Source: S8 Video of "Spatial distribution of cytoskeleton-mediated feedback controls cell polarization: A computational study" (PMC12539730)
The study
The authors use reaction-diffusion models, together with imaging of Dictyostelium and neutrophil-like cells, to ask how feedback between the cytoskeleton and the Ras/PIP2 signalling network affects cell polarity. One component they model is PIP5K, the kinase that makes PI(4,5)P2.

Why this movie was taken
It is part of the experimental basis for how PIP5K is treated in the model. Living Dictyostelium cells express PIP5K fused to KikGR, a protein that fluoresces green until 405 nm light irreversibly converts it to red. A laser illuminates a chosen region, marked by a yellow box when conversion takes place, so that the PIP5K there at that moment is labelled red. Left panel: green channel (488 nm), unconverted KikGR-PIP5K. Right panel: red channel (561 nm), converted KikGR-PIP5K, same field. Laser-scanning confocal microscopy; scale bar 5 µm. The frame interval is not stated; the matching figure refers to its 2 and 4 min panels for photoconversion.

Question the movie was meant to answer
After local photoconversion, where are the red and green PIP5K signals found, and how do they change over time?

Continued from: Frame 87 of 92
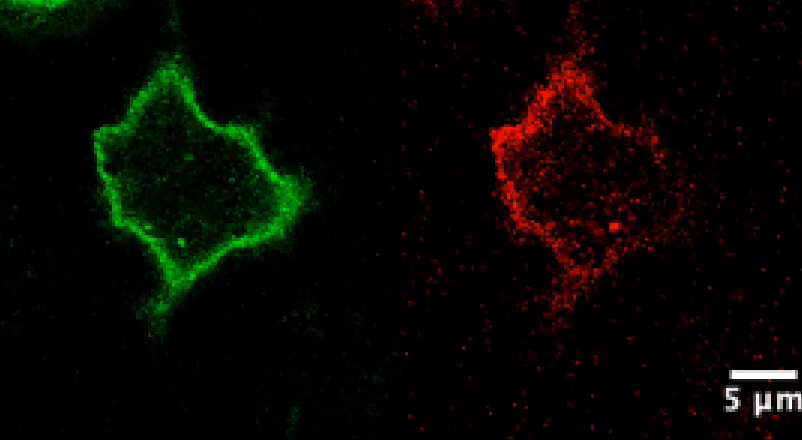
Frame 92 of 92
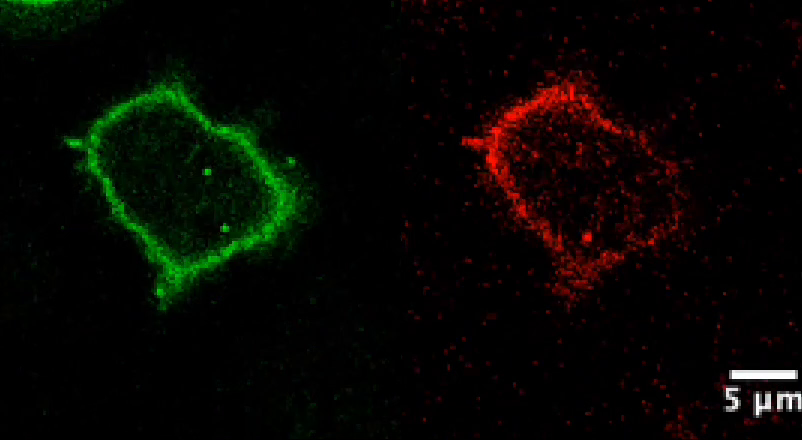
The flank protrusion collapses to a spike as the cell rounds up, ending the movie without a lasting front. The new corner first curls at its edge, then within about a frame becomes a thin flap lying against the body, and finally a short process 1.5–2 µm long. The shoulder tip withdraws by roughly 2 µm and loses its thread, while the dip between shoulder and flank fills out, probably as actin assembly and contraction rebalance.

Both PIP5K pools line the spike, as expected for membrane drawn from the labelled region. Converted kinase still peaks along flank and shoulder, but a faint, broken line now nearly closes around the far corner. Unconverted PIP5K on the flank has recovered to about 85% of the level on the rest of the rim, so it too is not fully evened out. The pools thus mix along the membrane without becoming uniform, which favours slow lateral diffusion, aided by membrane movement; limited cytosolic exchange remains possible.

The converted spot again lies apart from unconverted puncta, so it gives no evidence of endocytic transport.

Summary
PIP5K makes PI(4,5)P2 at the plasma membrane, where it stays mostly bound while moving slowly along the surface. Times are frame numbers, as no interval is given. Before conversion (frames 1–4), unconverted PIP5K outlined the whole cell with little cytoplasmic signal. By frame 5, 405 nm light had converted the PIP5K on one flank, cutting the unconverted rim there to about a fifth. That gap refilled slowly, mainly from the rear-facing end: to about 40% of the level on the rest of the rim at frame 10, 60% near frame 38 and 85% at the end. Converted PIP5K rounded the shoulder by frame 15, reached the far side faintly by frame 38, and nearly closed a weak, broken outline by frame 92, still peaking on flank and shoulder.

Meanwhile the cell never settled on a front and moved only about 2 µm overall. Ruffles opposite the flank (frame 4) gave way to a lobe beside it (7–15), then protrusions rose and collapsed at the far corner (32–50), former tail (55–66), base (73–84), shoulder (84–87) and flank (87–92), probably through shifting actin assembly and contraction. They carried nearby labelled membrane with them.

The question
Converted PIP5K appeared as a membrane strip at the illuminated flank (frame 5), then spread outward as a continuous gradient (frames 10, 15, 38, 73). It faintly reached most of the perimeter by frame 92 without becoming uniform: the converted share of displayed signal was still several-fold higher at the flank than at the far corner. Unconverted PIP5K dropped sharply on that flank, refilled it gradually and incompletely, and otherwise remained around the whole rim.

The movie answers where the pools go clearly, but rates and mechanism only partly. The graded spread favours slow lateral diffusion over rapid cytosolic exchange. In comparable photoconversion assays, shuttling proteins such as PTEN lost their converted membrane signal within about 70 s as activity waves crossed the marked patch, while PKBR1 and Gβγ stayed and moved laterally [PMC10689845]; PIP5K here looks more like the second group, although no activity marker was imaged. A weak converted haze inside the cell from frame 5 suggests a small soluble pool or out-of-focus membrane. Membrane flow and folding also contribute. Unconverted signal on the unmarked rim fell by less than a fifth, from mixing, bleaching or both, and converted signal is saturated at the early peak, so amounts cannot be compared. This is one cell with no stated interval.

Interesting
1. Young protrusions retained PIP5K (frames 32, 55, 84). Losing PIP5K may not be needed to start a protrusion, or loss may require a stable front. Moderately sure, since folding could hide modest depletion. Test: image PIP5K with a Ras-activity sensor and an inert membrane marker, and measure their ratio.

2. Protrusions from the marked region inherited converted PIP5K, with sharp drops at the base pocket (frame 73) and shoulder notch (frame 84). Membrane shape may transport or temporarily partition the kinase. Fairly sure of inheritance, unsure of any barrier. Test: convert PIP5K and an inert membrane protein in cells with and without latrunculin, using volumetric imaging.

3. PIP5K-positive structures appeared inside the cell (frames 18–50) and as puncta (frames 73, 92). Those beside the marked flank sometimes held both pools (frames 42, 50), as infolded marked membrane would. A separate converted spot deeper in the cell overlapped unconverted puncta only in isolated frames (35, 82) and may be autofluorescence. Low confidence. Test: add a fluid-phase dye and endosome markers, and image unlabelled cells.

